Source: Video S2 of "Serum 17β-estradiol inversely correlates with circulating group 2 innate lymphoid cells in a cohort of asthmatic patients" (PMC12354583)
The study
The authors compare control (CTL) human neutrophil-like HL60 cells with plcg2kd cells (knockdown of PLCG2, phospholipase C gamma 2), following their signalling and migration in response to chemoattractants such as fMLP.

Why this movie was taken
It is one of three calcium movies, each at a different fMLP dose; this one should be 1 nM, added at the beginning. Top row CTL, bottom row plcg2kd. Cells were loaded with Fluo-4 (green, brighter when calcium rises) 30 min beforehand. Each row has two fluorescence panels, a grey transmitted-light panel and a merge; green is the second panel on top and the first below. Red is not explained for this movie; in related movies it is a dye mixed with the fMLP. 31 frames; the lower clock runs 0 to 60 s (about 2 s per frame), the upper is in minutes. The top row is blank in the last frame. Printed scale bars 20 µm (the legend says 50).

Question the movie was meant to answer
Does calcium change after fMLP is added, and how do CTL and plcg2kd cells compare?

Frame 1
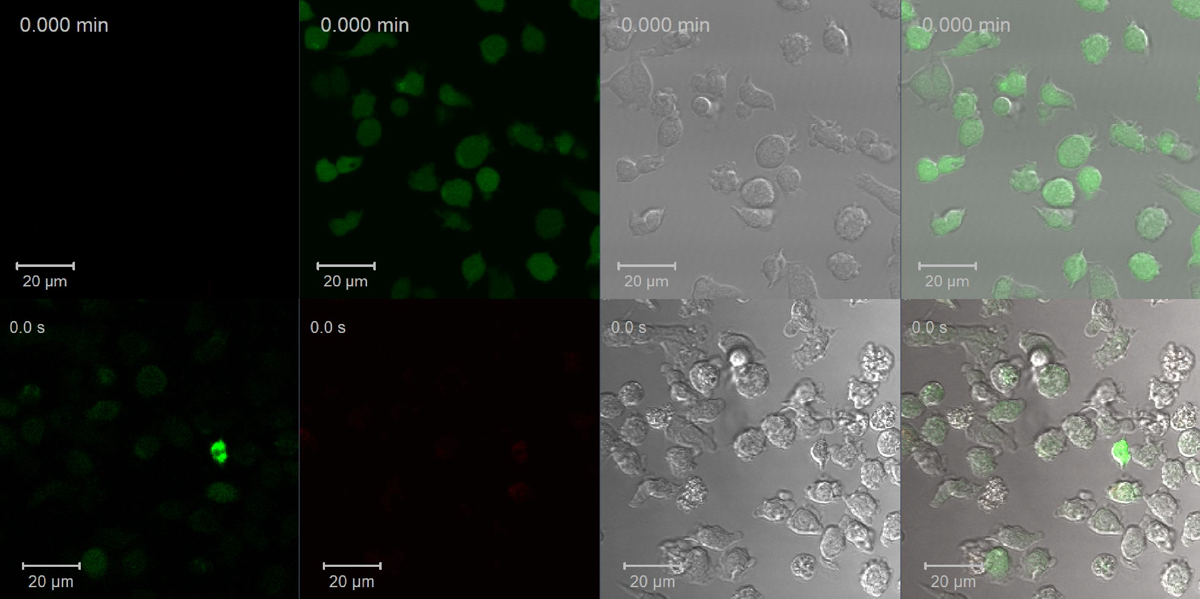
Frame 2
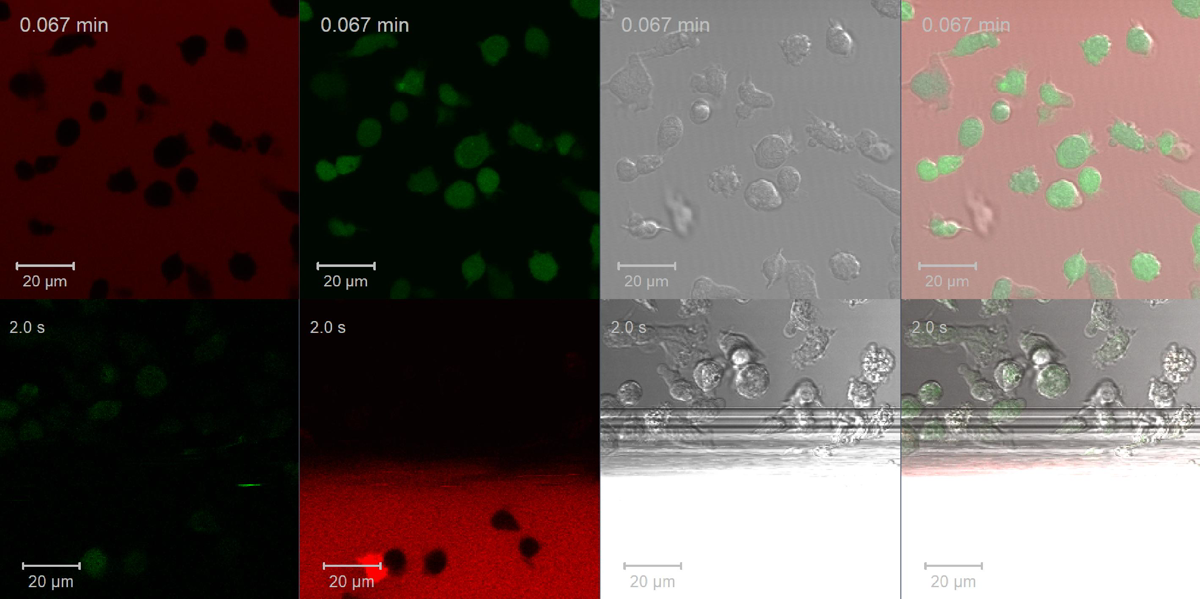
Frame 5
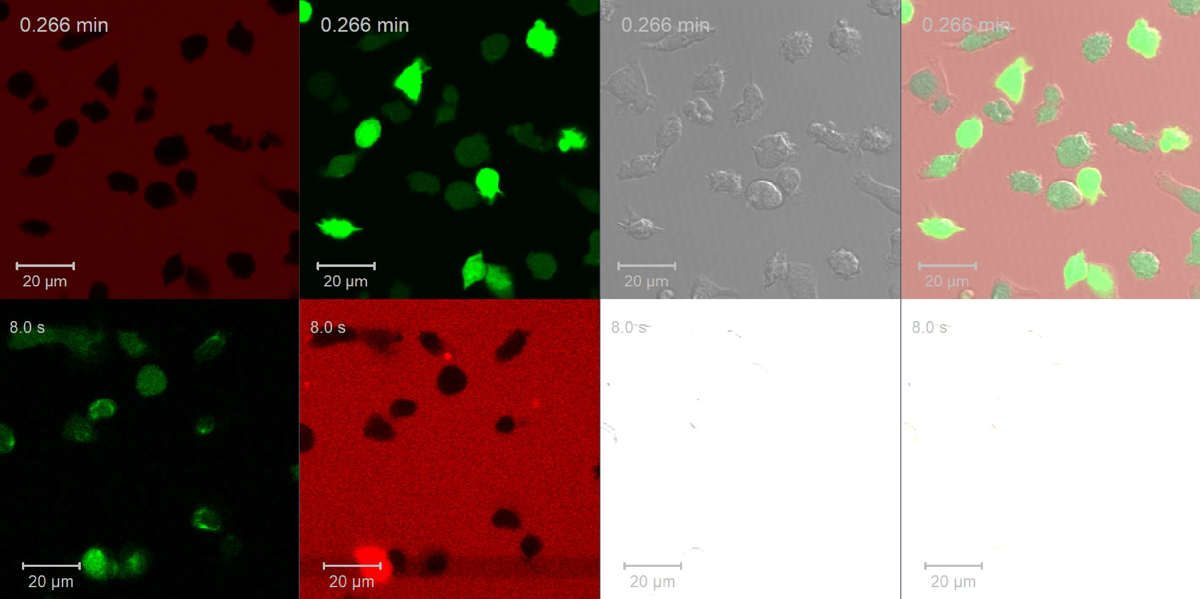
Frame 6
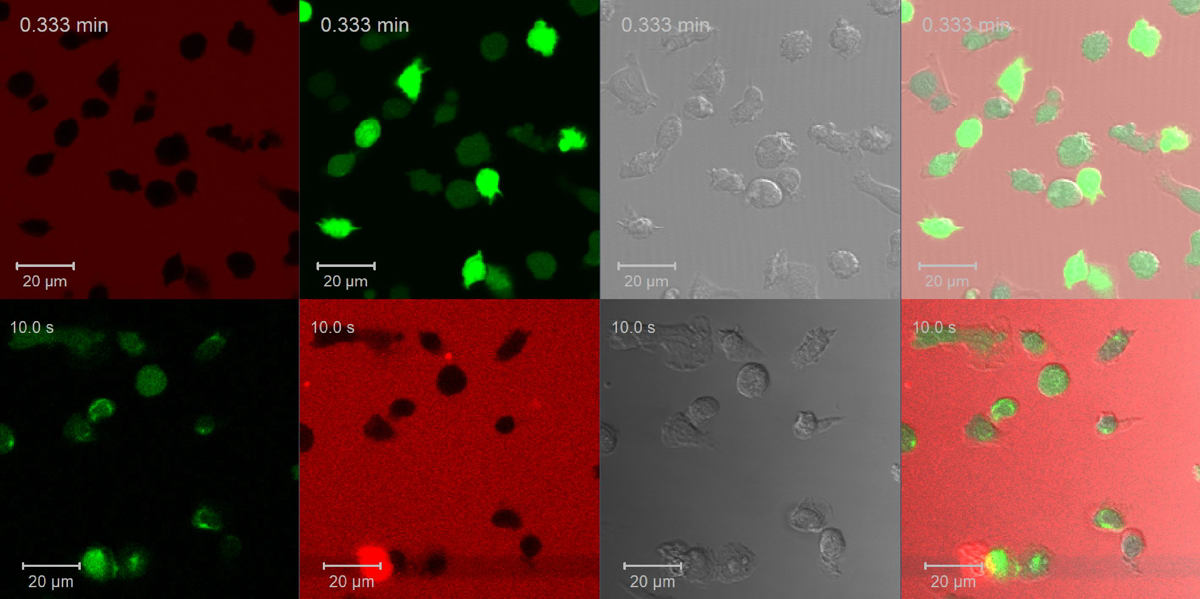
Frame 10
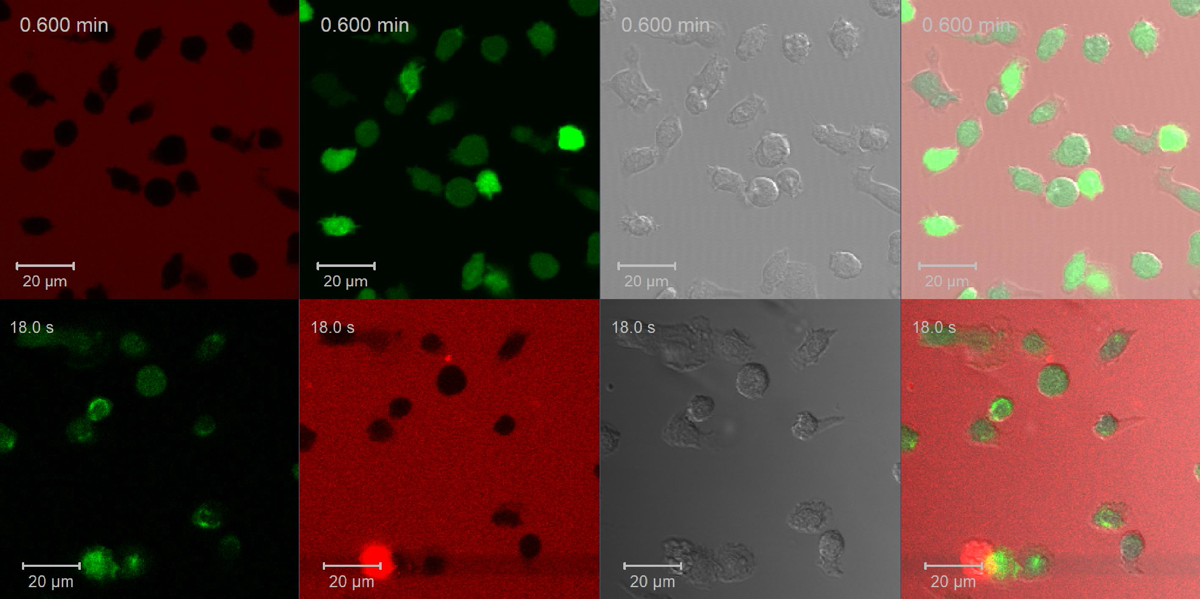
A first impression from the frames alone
Two touching CTL cells fire one after the other, like a possible relay, while the next cell stays quiet. Seen: the cell that starts dimmer is bright by 8 s (top clock) and fading by 12-16 s. Its touching neighbour is still low at 12 s, brightens at 16 s, peaks at 20 s and is falling by 24 s. A third cell one to two cell diameters away barely changes, although dye surrounds all three about evenly from 4 s. The notes treat onsets as independent. Known: neutrophils can relay signals through secreted ATP and LTB4. Inference: the first cell could have triggered the second by secretion or contact. One pair can also be chance, because many CTL cells fire in this window.

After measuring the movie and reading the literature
Two touching cells fire in turn, probably coincidence
After a bacterial peptide is added, one neutrophil-like cell lights up with calcium and its touching neighbour follows about 8 seconds later, but this is one pair, most other close neighbours of firing cells do not follow, and uneven response times explain it without any message between the cells.

When neutrophil-like cells are bathed in a low dose of the bacterial peptide fMLP, some release calcium at once, some late and some not at all. The question was whether one late cell was set off by the neighbour it touches. That cause could not be tested here: nothing was blocked, frames are 4 s apart, and only one touching pair fired.

The sequence itself is real. Cell A jumps from 22 to 203 grey levels at 8 s and is fading by 12-16 s. Its touching neighbour B stays at 50-59 until 12 s, reaches 225 at 16 s and peaks at 20 s. A third cell stays at 59-63 (pictures). Dye is similar around all three by 8-12 s, and B saturates while A fades, so neither dye delivery nor spilled light explains the main jump.

The relay reading is not supported. Nine of 22 tracked cells fire within three frames across the field, and B is the last of them. In 24 of 36 pairs of these nine, the two cells would appear to fire one or two frames apart. Of eight pairs closer than 40 pixels, six have a silent partner and only A and B both fire. Shuffled onsets give as many sequential neighbours at all four distances tried (P=0.36-0.90), while a planted strong relay is detected (P=0.01). This speaks against a common relay; a rare one remains possible.

The 10 nM movie shows that lateness needs no firing neighbour: two of 11 firing cells are late with the nearest firing cell 69 and 112 pixels away, and its one touching firing pair is simultaneous. The 0.1 nM movie could not be tested, as no onsets were detected. The knockdown row matches the one in the 10 nM movie at all four frames compared, so it is no separate control.

Some measurements go against me. A gap of exactly two frames is shared by only four of 36 pairs. B creeps up before its jump, more on A's side; but a silent cell beside another firing cell does the same. B's transmitted-light pattern changes before its calcium, yet the silent third cell also changes later, so this settles nothing.

The source paper, PMC12354650, reports a synchronized first rise, then asynchronous activity, and its Figure S1 plots early, late and silent cells at this dose. Figure 1 could not be opened. Contact-dependent calcium spread is known in zebrafish neutrophils (PMC7372224). I put independent firing at about 80% and a relay at about 13%. Many touching pairs, filmed faster with ATP and LTB4 signalling blocked, would decide.

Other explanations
Relay from A to B by contact, ATP, LTB4 or a mechanical tug (about 13%): for, order, contact, 4-12 s lag, near-side creep, and a mechanism known in zebrafish neutrophils (PMC7372224). Against, 6 of 8 close pairs have a silent partner and no excess of sequential neighbours; mechanism untested. Delayed fMLP arrival at B (about 4%): against, dye is similar around A, B and C by frames 3-4 and B fires at frame 5; dye is only a proxy for peptide in the gap between cells. Optical spill or focus (about 3%): cannot make the main jump, since B saturates while A fades and C is unchanged; it could contribute to the early creep, as A's blurred flank extends about 12 px on its open side.

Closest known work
PMC12354650 (opened, the source): same cells and dose; plots single-cell responses with uneven timing; does not analyse neighbours in the passages read. PMC7372224 (opened passages; nearest to the relay idea): zebrafish neutrophils at wounds pass a sustained calcium alarm signal to contacting cells through Cx43 hemichannels and ATP; same in contact-related calcium spread, differs in being in vivo, sustained, with necrotic tissue, and tested by blocking. PMC11201259 (opened passages): ATP with fMLP changes calcium and LTB4 synthesis in human neutrophils; no neighbour timing in the passages read. Left as new: only the order of firing in one HL60 pair, which does not exceed chance.

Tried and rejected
Relay excess: shuffle at four distances found none; planted positive control detected at 42 px. Distance dependence of weak late rises: none. Video3 CTL neighbour test: zero onsets detected, so planted control could not run and the result counts for nothing. Sub-frame order from contact-side start in B: not resolvable at 4 s. Side check: the plcg2kd row of Video2 matches that of Video1 at 4 of 4 frames compared (correlation 0.949-0.989; 0.24 against Video3; 0.57 against a different frame), so it is not an independent 1 nM comparison here; which dose it shows is unknown.

